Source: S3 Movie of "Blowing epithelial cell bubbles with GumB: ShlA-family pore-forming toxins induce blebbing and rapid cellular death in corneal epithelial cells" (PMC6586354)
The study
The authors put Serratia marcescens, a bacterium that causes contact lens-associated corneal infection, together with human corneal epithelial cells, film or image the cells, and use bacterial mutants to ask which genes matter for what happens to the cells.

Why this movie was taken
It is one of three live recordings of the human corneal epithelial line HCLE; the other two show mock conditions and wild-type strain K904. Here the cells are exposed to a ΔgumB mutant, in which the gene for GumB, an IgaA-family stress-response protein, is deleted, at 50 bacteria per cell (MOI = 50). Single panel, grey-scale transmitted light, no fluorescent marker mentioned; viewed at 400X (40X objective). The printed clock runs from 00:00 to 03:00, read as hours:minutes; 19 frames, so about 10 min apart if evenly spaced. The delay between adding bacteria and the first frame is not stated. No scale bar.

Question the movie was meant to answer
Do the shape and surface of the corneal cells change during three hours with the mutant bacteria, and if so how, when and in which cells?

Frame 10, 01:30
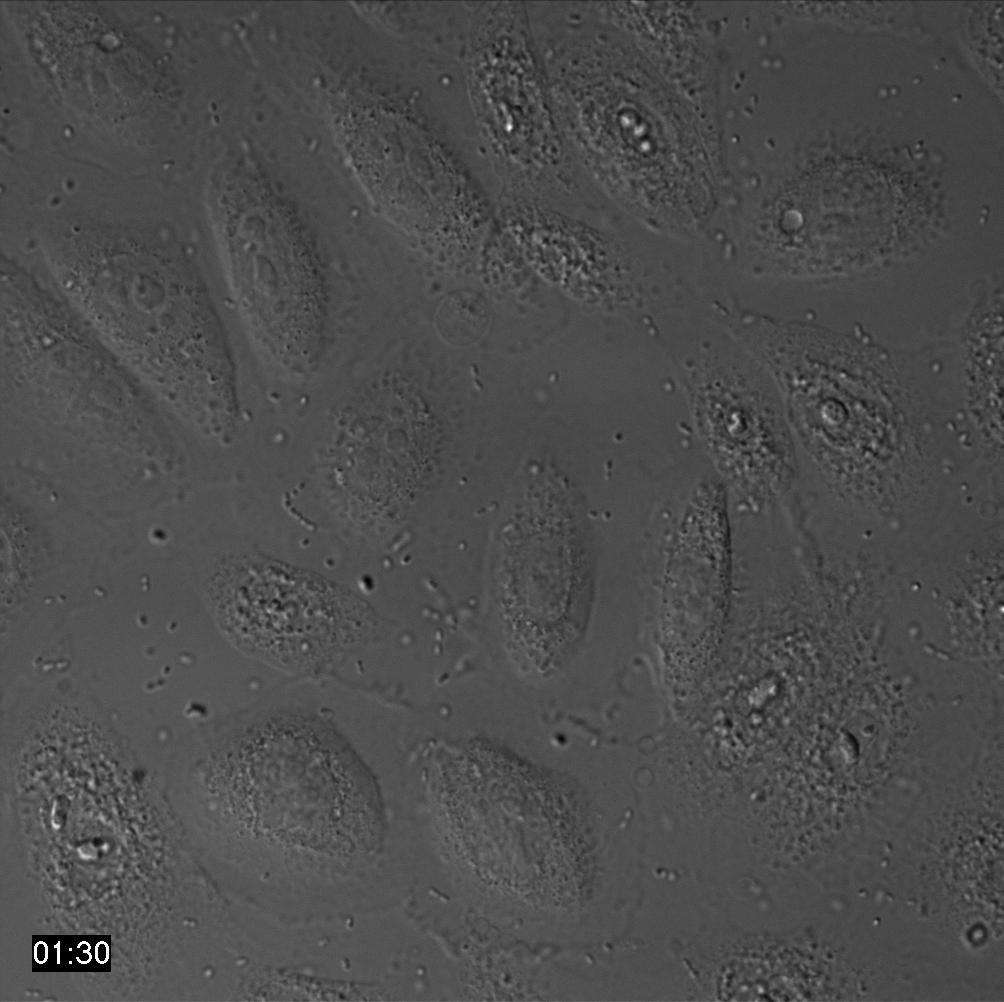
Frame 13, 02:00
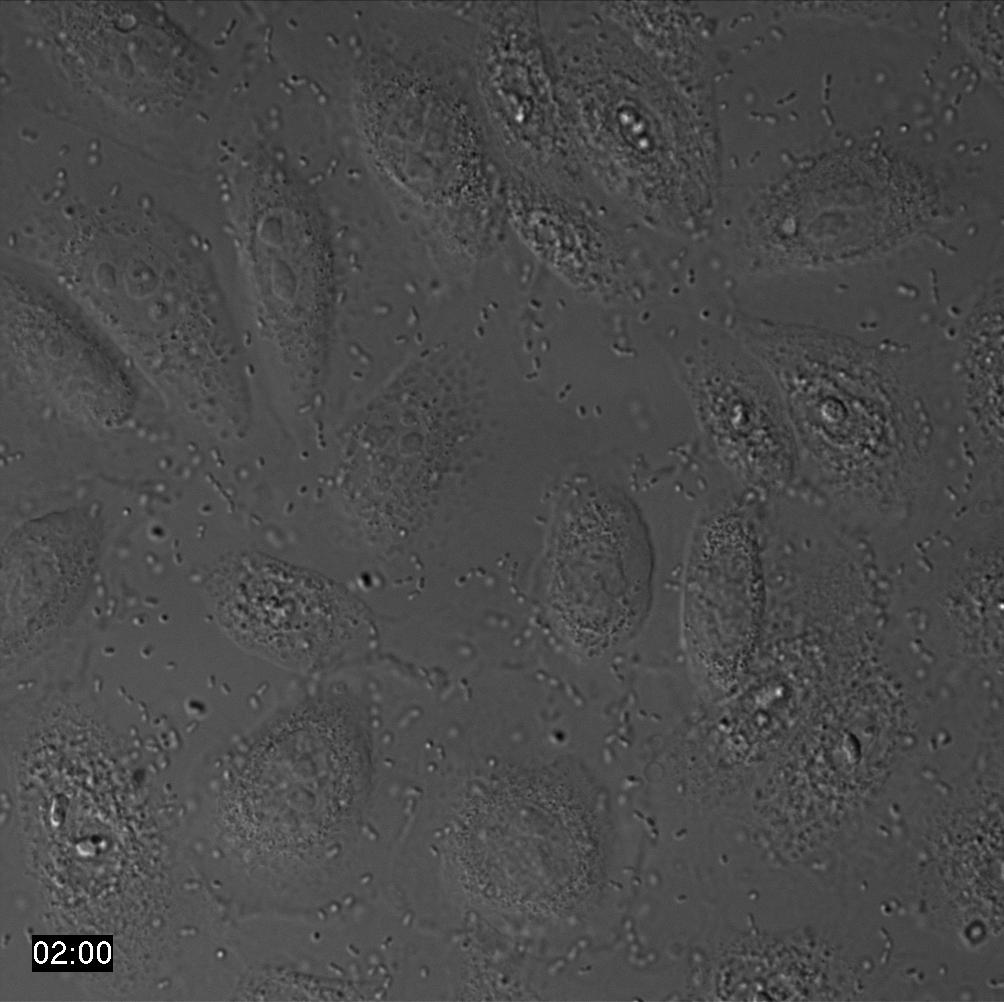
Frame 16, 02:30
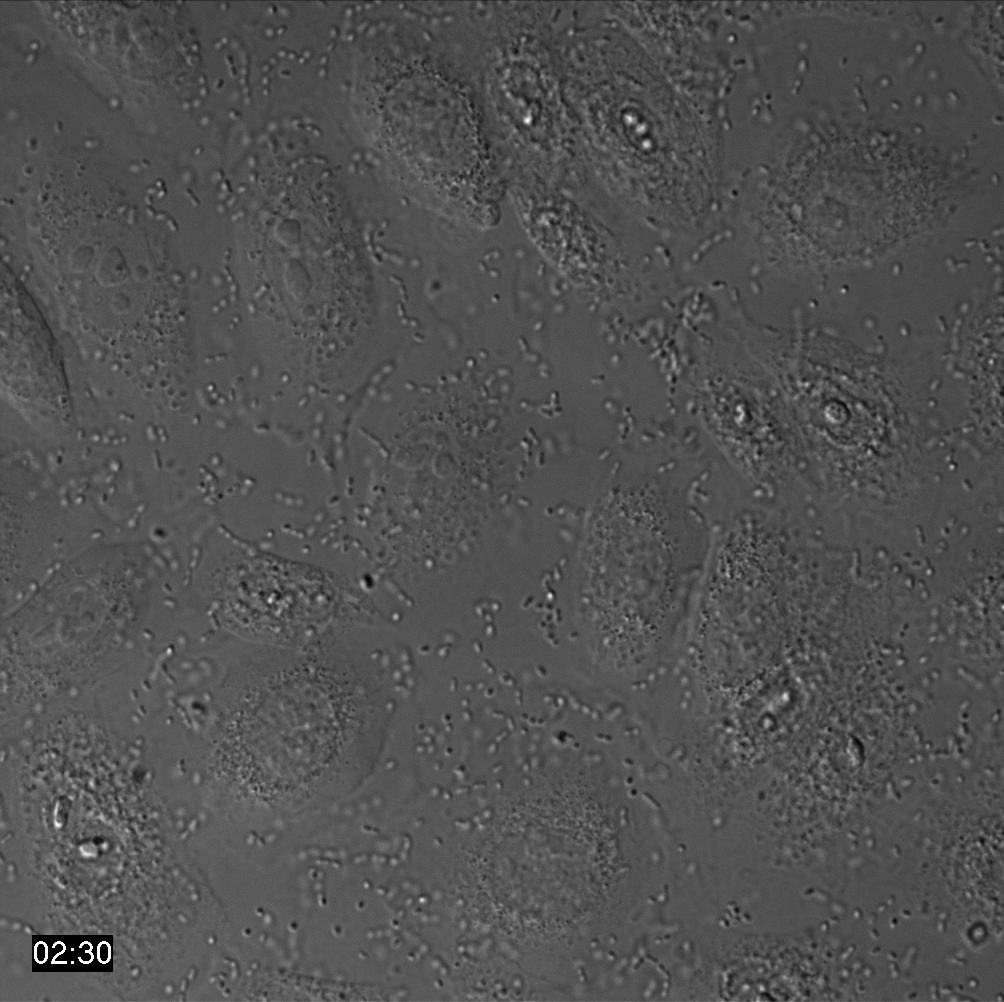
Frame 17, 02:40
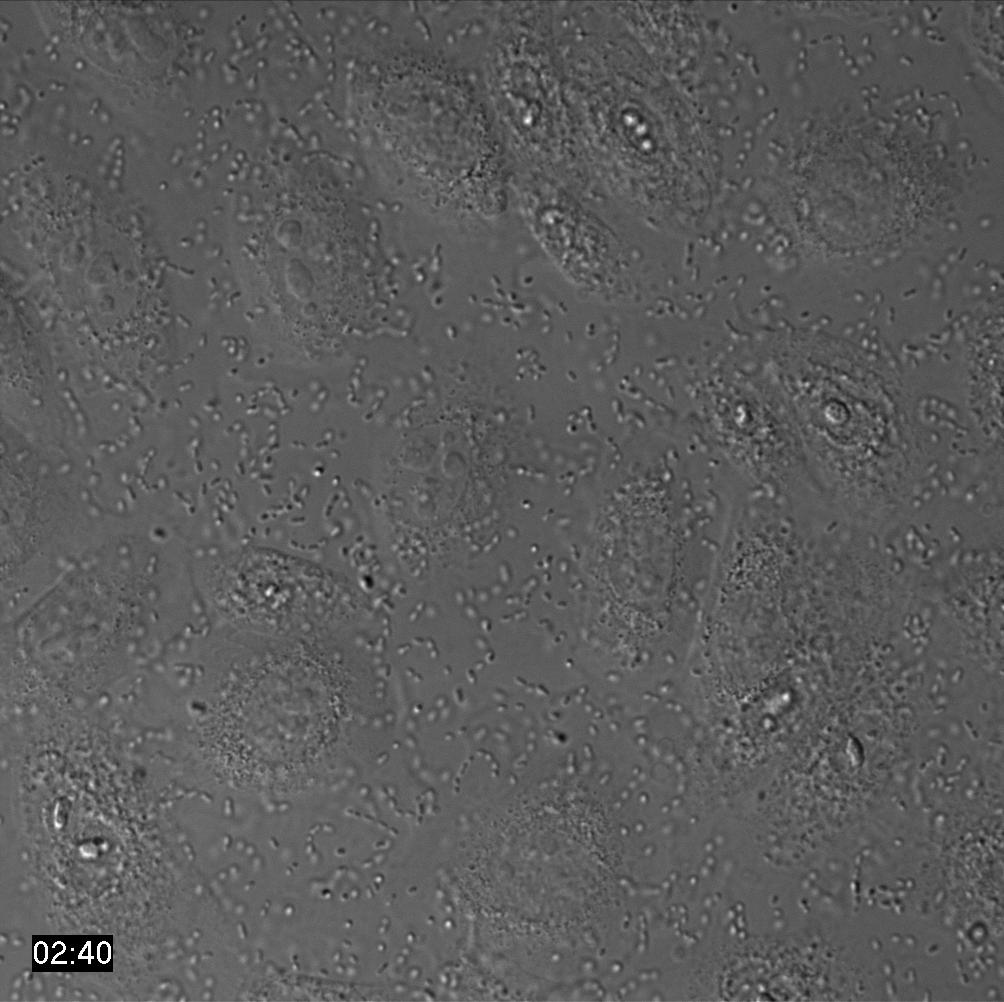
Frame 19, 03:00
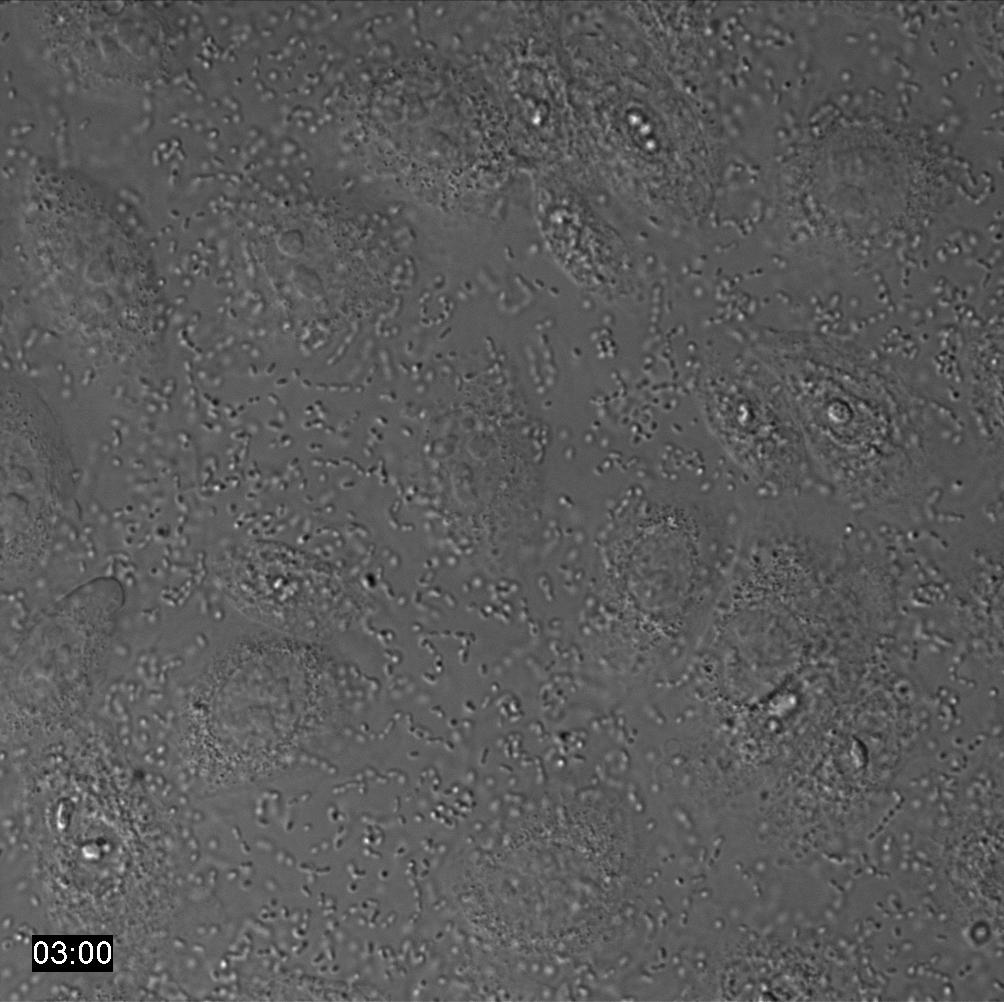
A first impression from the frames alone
Flat cells keep crawling and spreading for an hour beneath a dense mutant bacterial population without widespread blebs. Seen: from 02:00 rods are dense and still rising, yet flat cells shift, broaden and keep distinct nucleoli. In the companion wild-type movie, as recorded in the notes, most cells bleb by 00:30 at a similar density. Known: deleting gumB strongly activates Rcs, which controls the cytolysin ShlA. Inference: the mutant probably lacks enough of a bleb-inducing activity, so low bacterial number alone is a poor explanation. Delayed contact and a slower time course remain possible.

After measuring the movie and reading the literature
Mutant Serratia leaves many corneal cells moving, unblebbed
In this one movie, none of 21 followed corneal cells forms a clear large bleb during an hour among dense ΔgumB bacteria and 12 flat ones keep changing, as the source paper reports and explains by loss of the ShlA toxin, but the other 9 cells are frozen and look dead.

What the movie cannot test comes first: contact with bacteria, cell viability, equal cumulative exposure, the cause of the missing blebs and anything after three hours.

What is seen is narrower than the title. In one ΔgumB field I followed 21 cells from 02:00 to 03:00. None of 12 flat cells and none of 9 frozen cells shows a clear large bleb; one flat cell is ambiguous. Scored the same way, 11 of 15 wild-type cells carry a clear dome at 02:00, and three more lie beside one. Flat cells moved a median of about 45 px against 4-5 px for dust. Three tracks are unreliable; of the other nine, seven moved further than any frozen cell and two did not.

Rods rose from 15 to 35 per tile, with 0-1 in mock. They reached the wild-type count at first blebbing, 20, only at 02:20, so the density comparison covers 40 minutes. These are rods in view, not attached rods, and many late ones lie above the focal plane. I found shape change but no measured gain in area, so 'spreading' is not confirmed. Nucleoli stay clear in some cells only.

Nine of the 21 cells speak against a simple picture of healthy cells. They have compact bright nucleoli and become frozen within about the first 40 minutes, as wild-type-exposed cells do but without domes; none of nine tracked mock cells does. Death is inferred. Their nucleoli were abnormal in the first frame, when rods were few, so earlier damage is more likely than a new bacterial effect.

The interpretation is supported, but by the paper's genetics. At two hours ΔgumB gives 0% blebs (n = 159) and calcein-positive cells; shlA transcript falls 100-fold; plasmid shlBA restores blebs; ΔgumB rcsB gives 94% (n = 252), and adding rcsB back gives 0% (n = 338). ΔshlB also gives 0%. ΔgumB is nearly non-toxic even at MOI 200, which argues against low numbers as the main cause. A slow course remains open: Fig 1D starts blebs at about 75-105 minutes, and the movie clock probably starts after inoculation (inference).

Flat cells moved less than mock cells (45 against 114 px). Published migration inhibition by Serratia makes that a lead, but tracking is weak and fields differ.

The nearest paper is the source itself, PMC6586354. What is left is a description of movement in one movie and an unexplained frozen subset. Low interest.

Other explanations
(a) Fewer bacteria or later contact: real in this movie (00:30: 4 against 20 per tile; blurred late rods), so the movie alone is not a matched test. Against it as main cause: near-zero toxicity at MOI 200 and rescue by shlBA. About 5% as main cause; likely contributes to timing.
(b) Slower time course, blebs after 3 h: not excluded; only the two-hour assays speak to it. Fig 1D starts blebs at about 75-105 min and the wild-type movie shows them at 00:20-00:30, so the printed clock probably starts about an hour after inoculation (inference). Under 10%.
(c) Poor growth: rods rise here, and growth in larval homogenate is similar to wild type. Under 2%.
(d) Focus hiding blebs: late focus shift is real, but outlines remain and wild-type domes are obvious in the same optics. Under 3%.
(e) Cells already dead and unable to bleb: possible for the 9 frozen cells; not for the 12 changing cells.
Rivals overlap, so these do not sum to 100%.

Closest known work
PMC6586354 (source, opened): nearest. Same strain, cells, MOI, unblebbed result and mechanism. Left over: only a descriptive account of movement and rod density in one movie, and the 9 frozen cells.
PMC4650533 (opened at passages): S. marcescens bacteria and secretomes inhibit HCLE migration without killing, LPS implicated; it could bear on slower movement here, but not ΔgumB and not this assay.
PMC7098141 (opened at passages): ΔgumB secretomes are defective in inducing autophagy in HCLE; ShlA implicated; different readout.
PMC5584975 (abstract only): ShlA triggers calcium influx and cadherin cleavage; no gumB in the abstract.
PMC10474472 (abstract only): ShlA-dependent autophagy and egress in CHO cells.

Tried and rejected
Whole-frame blob counts: rejected, cell granules swamp rods (over 1,000 objects in mock); replaced by low-percentile tiles with mock as zero control, though faint lines in wild type may add some false counts. Flat tracks C, F and G: unreliable. Area segmentation not attempted because rods hide edges. No repeated or spliced frames (neighbour correlation 0.2-0.6). Stage shift of about 20 and 7 px is confined to the first two steps and precedes the window, but it and the focus change lower the early texture match, so the exact time of freezing is uncertain. Slower movement than mock is not claimed as an effect of bacteria.

